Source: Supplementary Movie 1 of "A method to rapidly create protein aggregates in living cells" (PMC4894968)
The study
The authors engineer a fluorescent fusion protein whose folding state is meant to be controlled by a small cell-permeable ligand, Shield-1 (S1), and test how it behaves in cultured cells and in live animals when the ligand is present, removed or given back.

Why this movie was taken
It is the ligand-present condition of a time-lapse set; companion movies show S1 withdrawn, or withdrawn and then re-added. HEK293 cells stably express the fusion, called AgDD: a short N-terminal nuclear export signal, a destabilizing domain derived from FKBP12 (L106P), and superfolder GFP. Cells were sorted for high expression and kept in medium with S1 throughout. The single greyscale channel is GFP, so brightness reports where the fusion protein is and how much there is. Epifluorescence time-lapse at 37 °C and 5% CO2, one field, one panel. The printed clock runs from 0 h to 14.5 h over 31 frames, so about 0.5 h per frame. No scale bar is visible in the frames shown.

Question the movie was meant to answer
How is the GFP-tagged protein distributed within the cells while the ligand is present, and does that distribution change over the hours filmed?

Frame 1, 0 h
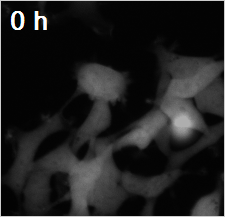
These HEK293 cells continuously make AgDD, in which a nuclear export signal and a destabilizing FKBP12 domain are joined to superfolder GFP. In other work, the L106P mutation leaves this domain poorly folded, and fusions carrying it are usually degraded by the proteasome; Shield-1 enters the cell, binds the domain and holds it in its folded state. Here the ligand is always present, so the movie tests whether the bound protein stays soluble over 14.5 h despite high expression, and it serves as the baseline for the withdrawal movies.

At 0 h AgDD behaves as a soluble protein: it fills the cell bodies smoothly and extends into thin processes and fine spiky protrusions, with no distinct bright puncta in the flat, attached cells. Small dark spots in some cells are probably vesicles or vacuoles that exclude it. Nuclei do not stand out as dark, despite the export signal; widefield blur from cytoplasm above and below could hide partial exclusion. Cells differ in brightness, which probably reflects both expression and thickness. One very bright, rounded body on the right-hand cluster is most likely a rounded-up cell, mitotic or dying, whose depth concentrates the signal; a single frame cannot decide, and its glare prevents judging protein distribution inside it.

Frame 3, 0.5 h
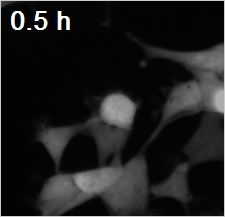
AgDD stays soluble while the cells carrying it change shape strongly. The broad, spiky cell at the upper edge of the left-hand group has probably become the compact, nearly round one now in its place. As it pulled in it left faint projections around its rim, possibly retraction fibres, and its AgDD signal rose evenly without forming puncta. Gathering the same protein into a thicker cell would explain this better than new synthesis in half an hour. It may be entering mitosis or simply retracting; no chromosomes can be made out to decide.

Neighbouring cells have also drawn in, opening wider gaps and leaving some joined by thin tethers in which AgDD is still smooth. This probably reflects actomyosin contraction and weak adhesion, common in HEK293 cells. The field also seems to have shifted, so matching individual cells is tentative. The saturated body persists beside the right-hand cluster, still unresolved.

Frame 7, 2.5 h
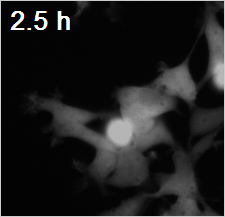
The cells keep AgDD soluble through 2.5 h while they repeatedly retract, spread and crawl over one another. Its signal remains smooth in spread cells and their extensions, with no new puncta, which fits Shield-1 continuing to hold the domain folded.

The compact cell from 0.5 h had probably elongated by 1 h and then spread into a broad sheet, without two clear daughters appearing. That makes brief retraction a better explanation than mitosis, and its rapid dimming fits thinning rather than protein loss.

Between 1 and 1.5 h another bright cell in the left-hand group apparently rounded up into a saturated body. It bore a lobe at 2 h, possibly a bleb or an overlapping neighbour, and is nearly round again now. Because it is cell-sized, a thick rounded cell is likelier than an AgDD aggregate, but saturation hides its interior; mitosis and death both remain possible. The right-hand body, if the same cell, has stayed saturated for 2.5 h but not round: it was an oval within attached, tapering cells at 1 to 1.5 h, and has been cut by the edge of the view since 2 h. It could be a thick cell lying on its neighbours, an arrested one or a dying one; its shape alone cannot decide.

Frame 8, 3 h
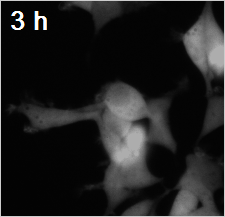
The rounded cell in the left-hand group has probably divided. Its single saturated sphere is now two bright lobes with a darker cleft between them, still touching. Rounding at 1 to 1.5 h and splitting by 3 h fits the duration of mitosis, so division now looks likelier than death, although blebbing or uneven re-spreading could look similar, and chromosomes are unlabelled. The lobes are probably bright because they are still thick, not because AgDD has aggregated.

Just above, the broad cell has drawn in and brightened evenly. A dimmer oval inside it is probably its nucleus, partly depleted of AgDD by the export signal; this refines the first note, which found no darker nuclei.

The tethered cell has left its place, and a vacuole-bearing cell now lies against the right-hand cell, so it probably pulled itself along its tether, though half-hour sampling leaves the match uncertain. The right-hand saturated body persists. Elsewhere AgDD stays smooth, still consistent with Shield-1 keeping it folded.

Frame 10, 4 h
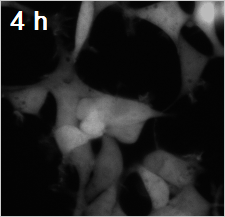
The cell that rounded up in the left-hand group has probably finished dividing, and its daughters are flattening again. The two saturated lobes of 3 h had dimmed and begun to spread by 3.5 h. By 4 h two bright, compact cells lie side by side, joined by a narrow neck that could be a remaining bridge or simple contact. Their AgDD is now below saturation and smooth, which argues strongly that the earlier glare was soluble protein in a thick cell. An aggregate would not be expected to disperse so evenly. With unlabelled chromosomes and crowded neighbours, lineage stays tentative.

The cell above them kept its dimmer oval at 3.5 h, then drew out into a tapered process by 4 h, leaving the oval fainter. A similar dim oval shows in the vacuole-bearing cell below, supporting modest nuclear depletion of AgDD by the export signal. Fine threads link separated cells, probably retraction fibres or stretched tethers. The right-hand saturated body persists, still unresolved.

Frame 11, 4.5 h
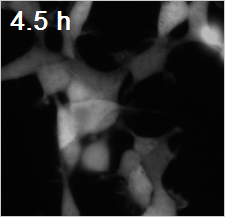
The presumed daughters have probably moved apart. One now lies stretched along the left margin of the group and the other sits higher, against the broad sheet, with the tapered cell crowding between them and no bridge visible. That fits completed division, although abscission itself can't be resolved and overlap makes the matching tentative. The stretched one has brightened again, reaching saturation over part of its length, so it is probably thicker or lies over a neighbour rather than flattening steadily, and AgDD in that part can't be judged. The other stays bright but smooth.

The tapered cell has shortened, leaving a faint thread where its process had pointed, probably a retraction fibre. As it became compact, the dim oval inside it reappeared clearly, with about a fifth less signal than the cytoplasm around it. A nucleus usually sits where a cell is thick, so lower signal there argues for real depletion of AgDD by the export signal rather than local thinning, though overlapping cells complicate this.

Below, an elongated cell has drawn into a compact, evenly filled one. The right-hand saturated body is oblong and still unresolved. Elsewhere AgDD shows no puncta despite this reshaping, consistent with Shield-1 keeping it folded.

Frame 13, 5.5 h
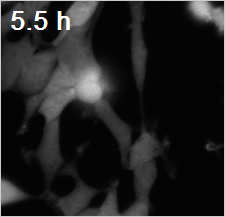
A second cell in the left-hand group is rounding up, possibly to divide. It is probably the compact cell that showed a dim oval at 4.5 h. By 5 h it had become thick and evenly bright with the oval gone, and by 5.5 h it is a near-saturated ball with a lobe. Nuclear envelope breakdown would let AgDD mix through the former nucleus, but blur from a thicker cell could hide the oval too. A blurred round cell lay partly behind it at 5 h; a slender cell now bridges from there to the right-hand cluster, perhaps the same cell re-spreading.

The presumed daughters have flattened and dimmed toward their neighbours' level, still smooth, supporting completed division. The right-hand saturated body has turned knobbly, which fits blebbing and favours a dying cell. Bright specks sit at protrusion tips, probably membrane ruffles, so AgDD still appears soluble within the spread cells.

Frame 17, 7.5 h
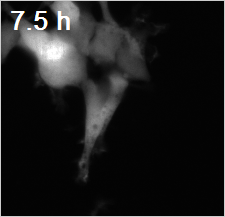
The cells keep AgDD soluble while the group breaks its contacts, rearranges and pulls together. Through 6 to 7 h most lie stretched and evenly filled; by 7.5 h several have gathered into a thick clump with a tapered cell trailing from it. This fits contraction and crawling on weak adhesions, though cells also leave the view, so lineages are largely lost.

The ball of 5.5 h had left its place by 6 h without an identifiable daughter pair, so my suggestion of a second division is not supported. A similarly bright rounded body with a long tail now lay about two cell widths away. It could be the same cell after crawling, or a neighbour contracting or overlapped. The knobbly and spherical bodies flanking it may be blebs or debris from a dying cell, and small round bodies were still lying in gaps at 6.5 h.

The new bright patch of 7.5 h fades gradually into a bulging mass and saturates only at its core, suggesting stacked or rounded cells rather than an aggregate. Round dark vacuoles exclude AgDD in several cells. Some sit near ruffled tips and are possibly macropinosomes. Spread cells still show no convincing puncta, consistent with Shield-1 keeping AgDD folded.

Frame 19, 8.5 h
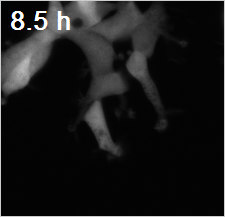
The thick clump has relaxed, and its cells have spread and then pulled apart, with AgDD still soluble. The saturated patch of 7.5 h had already given way by 8 h to overlapping, smoothly filled cells. This supports the earlier reading of stacked or rounded cells; thinning explains the lost brightness better than rapid degradation, and a solid aggregate would probably have stayed compact.

By 8.5 h the bright cells had separated toward the left, leaving a smooth concave edge between them and a central column of cells. That curve suggests contractile tension across contacts that still hold.

Two cells at the outer ends are polarised. The right-hand one had a short ruffled corner at 8 h and has since extended it into a long process with a ruffled tip. Dark vesicles cluster in the process rather than in the smooth cell body behind, as expected if ruffles form macropinosomes, although endosomes or lysosomes would look alike. The spread cells show no AgDD puncta.

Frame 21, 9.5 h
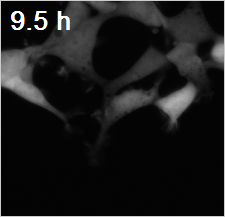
The cells have stretched into an open network, with AgDD still soluble. A small oval gap between broad cells at 9 h probably widened into the large, smooth-edged opening of 9.5 h. Its rounded outline and the concave arcs around it fit contractile cells pulling against contacts and adhesions that hold only at their ends. The central column had shortened by 9 h, and new strands now span the group; half-hour sampling leaves cell identities uncertain.

A bright cell entered from the right at 9 h. Two bright cells lie on that side now, one still at the margin of the view and one triangular, ending in a spiky tuft that is probably filopodia or retraction fibres. The one at the margin is the closer match in position, so where the triangular cell came from is unclear. Its even signal argues against aggregation. Bright specks within the left-hand gap look like ruffled protrusions, and a small, dim round body at the edge of the large opening lies outside the spread cells, so it is probably a bleb or cell fragment rather than a cytoplasmic punctum.

In the elongated cell beside it, dark vesicles ring a smooth, brighter centre, probably the nuclear region. The absence of dimming there suggests that nuclear depletion of AgDD is weak or hidden by thickness, tempering my earlier reading.

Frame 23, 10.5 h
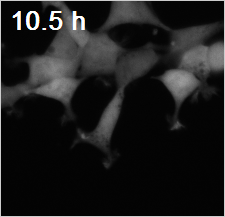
The cells are narrowing part of the network they had pulled open, and AgDD remains soluble throughout. The broad cells spread back across the large opening of 9.5 h, leaving a narrow, flattened gap by 10.5 h. That opening was therefore a reversible rearrangement rather than lasting loss of contact. The left-hand gap stays open: at 10 h a bright cell's arm met the elongated cell's tip and enclosed it, and by 10.5 h that arm had drawn back, leaving the gap smaller.

The triangular cell gives the clearest test. By 10 h it had let go of its tuft and contracted into a compact, brighter spindle; by 10.5 h it had re-spread with a new ruffle-tipped process and dimmed. A rise and fall within an hour, with smooth signal throughout, fits changing thickness better than AgDD synthesis and loss.

The elongated cell pushed a broad, ruffled front into free space, then became a forked cell tethered by a narrow neck. Its small vesicles gather mainly behind the ruffled front, but some also lie at the neck, so macropinosomes are only one explanation. Bright spots sit at protrusion tips, and small round bodies lie in or beside the narrowed upper gap, outside the cells' cytoplasm; no cytoplasmic puncta appear.

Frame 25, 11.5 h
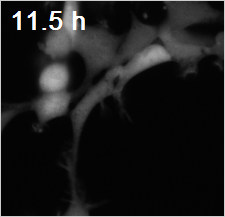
The cells along the free edge have lined up into a taut cable while AgDD stays soluble. By 11 h the triangular cell had pulled against its vacuole-bearing neighbour, trailing a thin process; the brighter patch there is probably their signals adding where they overlap. By 11.5 h it had apparently elongated along the sheet, end to end with the forked cell. A long strand now runs from the forked cell to a cell that has come into view below, where isolated protrusions had appeared at 11 h. Either cell could have made the strand. Its fine side spikes, perhaps retraction fibres or filopodia, and the smooth concave edge suggest contractile tension between anchored ends.

Of the two bright cells at the left, still wedge-shaped at 11 h, one has probably rounded into a ball within half an hour. It could be entering mitosis or simply detaching; its signal looks even and no daughters are visible. The vacuole-bearing cell has flattened and dimmed, with vesicles again behind a ruffled edge. No cytoplasmic AgDD puncta appear.

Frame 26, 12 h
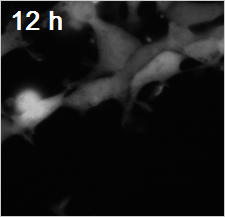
The taut edge cable has let go, and its cells have shortened while AgDD stays soluble. The long strand to the cell below is gone, leaving only a faint protrusion near where that cell had been. The edge cell it ran from has become broader, with a scalloped free margin and short trailing spikes. Contractile tension probably exceeded the strand's adhesion, so it detached and recoiled, though the break itself fell between frames and the lower cell may simply have moved out of view. Fine threads at nearby margins are probably retraction fibres.

At the left, the rounded cell and its wedge-shaped neighbour now merge into one bright outline, stretched toward the edge cell. The ball has probably settled against or over its neighbour, and their summed thickness would explain the rise in brightness and the surrounding glow. No daughter pair is visible, so mitosis remains undecided. The signal fades evenly into the tapered part, unlike a discrete aggregate, and the spread cells show no cytoplasmic puncta.

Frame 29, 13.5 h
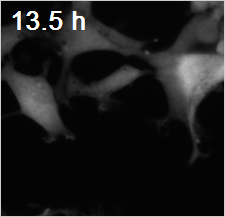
The cells are reopening their network and sending new processes into free space, with AgDD still soluble. They lay closely packed at 12.5 h; a small gap at 13 h probably widened into the smooth oval openings of 13.5 h, leaving a spindle-shaped cell held by a thin tether, as expected if cells contract between anchored ends.

At the left, the ball was gone by 12.5 h, leaving a spindle with a dim oval near its tip, probably a nucleus. A brighter rim of cytoplasm lay beyond the oval at the thinner edge, so tapering alone does not explain the dimness, which supports modest nuclear depletion of AgDD in this cell. The spindle became compact by 13 h, with the oval fainter, and then probably spread onto two ruffled feet. No daughter pair appeared, so detachment and re-spreading now looks likelier than mitosis, though a cell may have left the view. A few faint brighter spots in it could be surface folds or vesicles; they are too weak to call aggregates.

At the right, a long process with a forked, ruffled tip has grown from overlapping cells. The bright patch behind it, bounded by cell edges, is probably their AgDD signals adding up, since it stays smooth.

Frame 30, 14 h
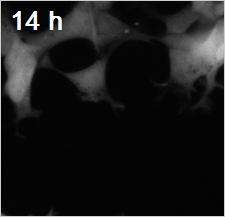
The cells pull in their long processes and spread broad ruffled margins instead, while AgDD stays soluble. The right-hand cell has lost its long forked process, which probably shortened into the several short branches it now carries, with dark vesicles clustered behind them. The spindle-shaped cell has probably let go of its thin tether and widened toward free space, leaving it triangular with a ruffled front. With that link gone, the gap to its right has become one large round opening, as expected if contractile cells pull on the few contacts that remain.

At the left, the cell on two feet has gathered its thick body back toward the sheet, leaving a thin, dim base with a trailing fibre; that base could also belong to an underlying neighbour. Its faint spots are no longer distinct, which favours surface folds or vesicles over stable aggregates. The two specks by the upper gap are probably the small round bodies that have lain in or beside that gap since about 9.5 to 10 h, often clear of any cell. Persistent blebs or cell fragments stuck nearby explain them better than new AgDD puncta in living cytoplasm, though what they contain is unknown.

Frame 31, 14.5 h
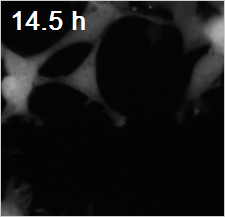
The cells end the movie still contracting and crawling, with AgDD still soluble. At the right, the overlapping broad cells have separated: a new cleft divides a dim upper cell from a smooth spindle that reaches into free space on ruffled feet. The bright overlap has become a compact, blurred mass where they still meet, probably a cell rounding or stacked above its neighbours; its interior can't be judged.

The triangular cell has narrowed its broad ruffled front into one process with a bright ruffled tip, and the opening beside it has grown, as expected if the cells pull between fewer contacts. At the left, a rounded bright body overlaps the thick cell, which has spread again at its base. A cell with a spiky fan of protrusions has entered below.

Across 14.5 h, AgDD brightness mostly followed cell thickness and overlap, and no lasting cytoplasmic puncta formed. That fits Shield-1 keeping it folded, but showing that the ligand is required needs the withdrawal movies.

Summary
HEK293 cells continuously make AgDD, whose FKBP12-derived domain is unstable when unliganded; Shield-1 is expected to hold it folded. Throughout 14.5 h with ligand, AgDD behaved as a soluble protein, filling cell bodies and thin processes smoothly while the cells kept reshaping.

Between 0 and 2.5 h cells retracted and re-spread, brightening when compact and dimming when flat. One cell rounded up by 1.5 h and probably divided between 3 and 4 h; its presumed daughters had flattened with even signal by 5.5 h, after one briefly brightened again. Another saturated body, oval by 1 h, became knobbly by 5 to 5.5 h, possibly a dying cell, and blebs or debris lay among the cells at 6 h. Cells clumped by 7.5 h, spread and polarised by 8.5 h, and opened a network at 9.5 h, of which the largest opening had narrowed by 10.5 h. They formed a taut edge cable at 11.5 h, which released by 12 h, and reopened gaps from 13.5 h. Actomyosin contraction against weak adhesions probably drove this, although movement through the field prevented following most cells.

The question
With Shield-1 present, AgDD is spread diffusely through the cells, including fine processes, and this does not visibly change over 14.5 h. The spread cells at 0, 4, 8.5, 11.5 and 14.5 h show it best: their signal is smooth, without lasting cytoplasmic puncta. Brightness changes mostly follow thickness and overlap. In the companion movie with ligand withdrawn at 0 h, the cells are full of bright puncta by 0.1 h, and the same spot search that finds several hundred there finds at most three in any frame here, those three in the knobbly bodies beside the cells or a bright patch next to them at 6 h. Other work with this system likewise reports diffuse protein with Shield-1 and aggregates within seconds to minutes of washout [PMC11648907].

The movie answers the question clearly for visible aggregation, but only partly for finer distribution. Saturated bodies hide their interiors, widefield blur obscures nuclear exclusion, small oligomers would be invisible, and cell turnover prevents measuring protein amount per cell. This movie alone cannot show that solubility requires Shield-1; the contrast with withdrawal supports it.

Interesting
First, a cell probably divided (1 to 4 h) with AgDD smooth once its daughters flattened, suggesting that liganded AgDD tolerates mitosis. Confidence is moderate; a chromosome marker and confocal imaging would confirm division and reveal any aggregates inside the rounded cell.

Second, dim ovals, probably nuclei, appear in some cells (3 to 4.5 h and 12.5 h, about a fifth dimmer than the surrounding cytoplasm where clearest) but not others (9.5 h). Nuclear export may be incomplete or vary between cells, or thickness may hide it. Confidence is low to moderate; a nuclear marker with confocal ratios, and export blocked with leptomycin B (if the signal uses CRM1), would test this.

Third, dark vesicles often gather behind ruffled fronts (8.5 h) and could be macropinosomes, although endosomes or lysosomes look alike. The clustering is fairly clear, but their identity is uncertain. Fluorescent dextran uptake, LysoTracker and the macropinocytosis inhibitor EIPA would help distinguish them; comparing parental cells and cells without Shield-1 would show whether AgDD or the ligand matters.

